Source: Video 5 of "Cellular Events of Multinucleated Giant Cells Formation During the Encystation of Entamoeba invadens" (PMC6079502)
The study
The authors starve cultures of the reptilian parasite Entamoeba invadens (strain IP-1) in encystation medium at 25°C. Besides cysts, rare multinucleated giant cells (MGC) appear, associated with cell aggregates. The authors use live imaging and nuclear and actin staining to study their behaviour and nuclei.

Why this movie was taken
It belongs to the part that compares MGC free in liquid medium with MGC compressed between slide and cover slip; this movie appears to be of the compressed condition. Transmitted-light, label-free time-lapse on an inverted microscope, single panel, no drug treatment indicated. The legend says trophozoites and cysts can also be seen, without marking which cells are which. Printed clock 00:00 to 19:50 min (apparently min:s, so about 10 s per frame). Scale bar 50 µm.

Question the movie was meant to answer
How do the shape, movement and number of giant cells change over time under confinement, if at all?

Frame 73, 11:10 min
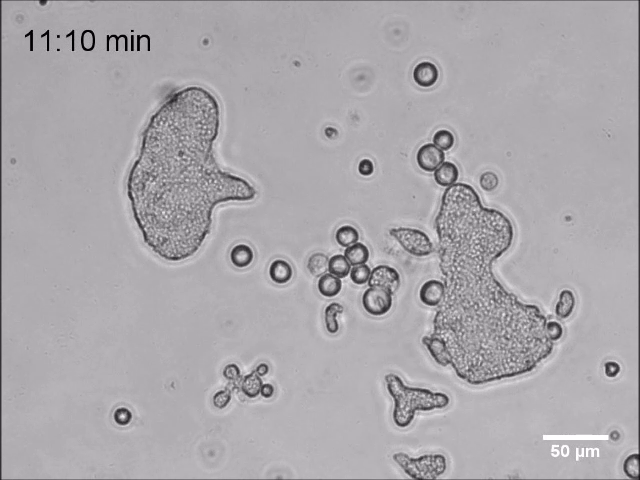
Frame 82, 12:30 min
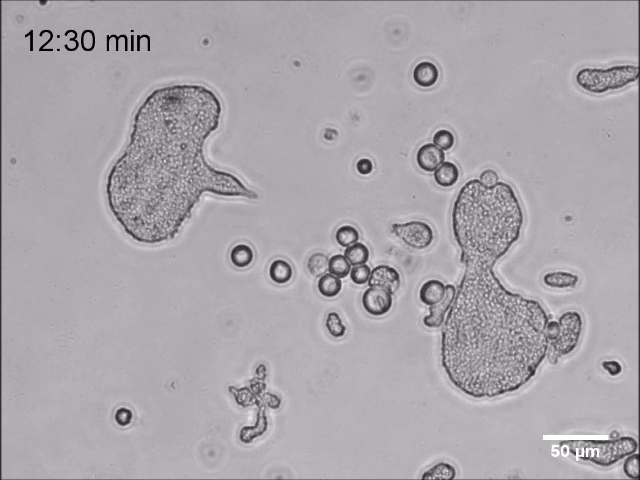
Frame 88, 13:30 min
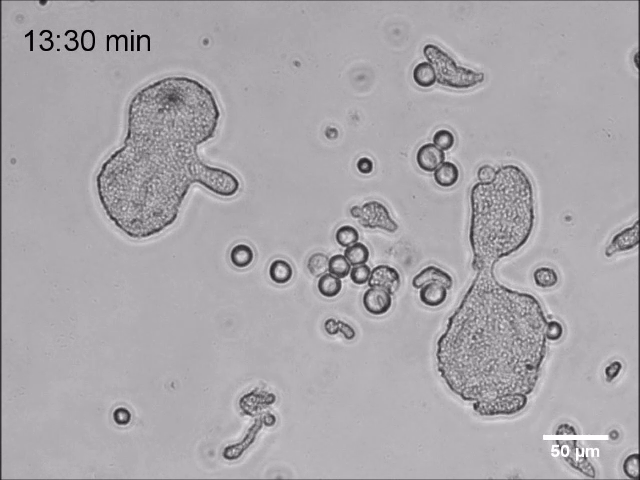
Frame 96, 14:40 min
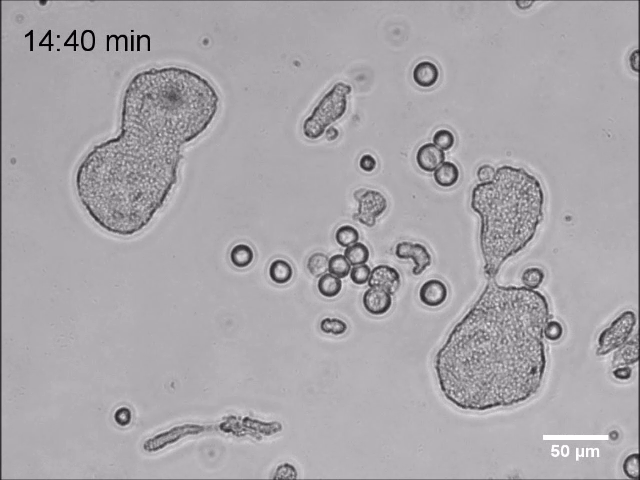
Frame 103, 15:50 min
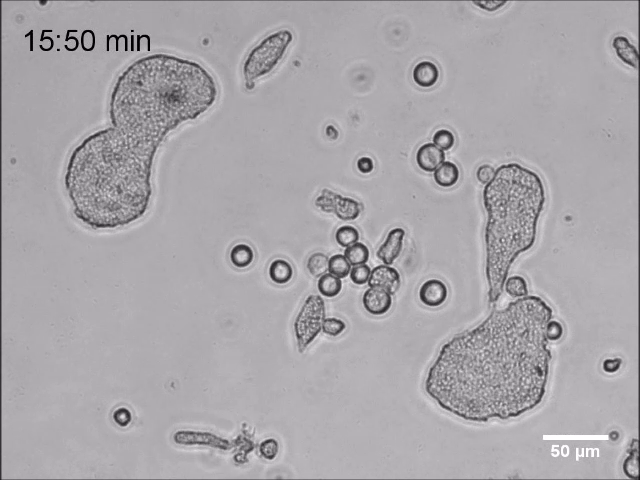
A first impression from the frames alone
A piece pinched from a spent bridge stump becomes an active, shape-changing amoeba within minutes. Seen: the anchored stump becomes a spindle, loses its visible link by 12:20-12:30, extends a process by 13:00-13:30, and later crawls and stretches. Inference: either it received a nucleus by chance from a very small share of cytoplasm, or it is an enucleate cytoplast with working actomyosin. Fragmenting giants could thus yield both large products and trophozoite-sized cells. After the close contact near 16:50 its identity relative to the trophozoite is uncertain, so the secure motility evidence is from 12:30 to about 16:30.

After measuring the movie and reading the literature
Pinched-off bridge remnant crawls away as small amoeba
In one movie, when a confined giant amoeba tore in two, one stump of the bridge between the halves was itself pinched off (about 3% of the giant's visible area) and crawled away as a small amoeba; whether it carried a nucleus cannot be seen.

The decisive test cannot be run: this movie has no DNA stain, so whether the crawling piece has a nucleus stays open. What follows rests on one fragment.

Confined Entamoeba invadens giant cells tear themselves apart by crawling in opposite directions. Here the first tear leaves a bridge stump beside a group of cysts, still joined to the second daughter. As that daughter moves away, the stump becomes a spindle on a thinning neck and is clearly free at frame 79, 12:00. Its origin from the giant is visible.

The piece then behaves as an amoeba. It glides off, puts out a process about a minute later, changes direction, becomes lobed, then elongates and crawls. Its area stays near 919 px (544 µm2), roughly 3% of the giant (estimated) and three quarters of a neighbouring trophozoite. Median speed is 24 µm/min against 1.2 for a fixed cyst, with a near pause at frames 90-94. The first glide could include recoil; the later runs could not.

The first reader thought identity was lost near 16:50. Size recovers it as an inference: the trophozoite met there measures 1184-1312 px, the fragment 871-987 px afterwards, and the merged area nearly equals the sum. A different small amoeba enters the cysts and must not be mistaken for it.

The event is not the rule. Of the four stumps left by two completed tears in this movie, one became a free cell and three were drawn back. No clear repeat was found in five other movies, two of them only sampled; bridge remnants in Video_4 and Video_7 stayed attached.

On the nucleus, the paper's ratio of about four nuclei per trophozoite-equivalent favours nucleation. Against it, nuclei clump and are shared unevenly, and the stained bridge shows none. Crawling does not decide, since enucleated Amoeba proteus also crawl. I put about 0.65 on a nucleated piece.

The paper reports fission down to trophozoite size with uneven nuclei, and Figure 4B contains this fragment, unlabelled; Figure 3 adds only giant-cell motility. In E. histolytica, irregular bridge-cutting already gives anucleate daughters. So the finding is real but modest: one tracked case in which a bridge stump became a third product. A live DNA stain of such pieces, with tracking of division and encystation, would settle the rest.

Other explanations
1. Enucleate cytoplast: not excluded, about 0.35. For: nucleus-free bridge in Video_7, anucleate daughters in E. histolytica, crawling cytoplasts in Amoeba proteus. Against: only the size-based estimate of nuclear number. (Rivals 1 and nucleation divide the case in which the fragment is real.)
2. The mover is an arriving trophozoite: rejected to frame 108 by following the fragment, about 0.02; a swap during the later contacts is opposed by size, about 0.1. 
3. Passive recoil, flow or drag: may contribute to the smooth glide at 79-86 and cannot be excluded there; it does not explain process extension, direction change and 60-106 µm/min steps at 104-106 while cysts stay still, about 0.02 for the whole track.
4. A separate trophozoite pressed against the giant from the start: opposed by the continuous neck and cytoplasm at 58-71, about 0.03.

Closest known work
Nearest opened: PMC6079502 (source, opened): same movie, same kind of event (cytofission to trophozoite size, uneven nuclei); it does not describe a bridge stump as a product. PMC2659751 (passages opened): E. histolytica severs a bridge, with or without neighbours, and yields uninucleate, multinucleate and anucleate daughters shown with Hoechst; differs in species, in using ordinary trophozoites, and in that the product is a daughter, not a bridge stump. PMC12341899 (passages opened): 200 microsurgically enucleated Amoeba proteus crawl with the same type of migratory pattern as nucleated cells; differs in species and artificial enucleation. Only openings of abstracts seen: PMC4552846 (anucleate Dictyostelium fragments bleb), PMC7374626 (multinucleate Acanthamoeba divide through stretchy bridges), PMC2645504 (model of cytofission and fragmentation). Left as new: one tracked case in which the bridge stump itself becomes a third, crawling product in E. invadens.

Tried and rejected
Rejected: arriving-trophozoite identity (following the fragment, then size); the small amoeba at the cysts as the fragment (it has its own track). Rejected: bridge stumps generally become movers (3 of 4 stumps here were drawn back; none seen elsewhere). A first segmentation failed and was replaced. The automatic track ended at 108 and was resumed from per-frame areas and by eye. The trophozoite speed comparison in a check failed with an error and was repeated in looser form. A stained bridge-derived mover was sought in Video_7: the remnant stayed attached and showed no visible nuclei. Granularity was not used, as it does not report nuclei.

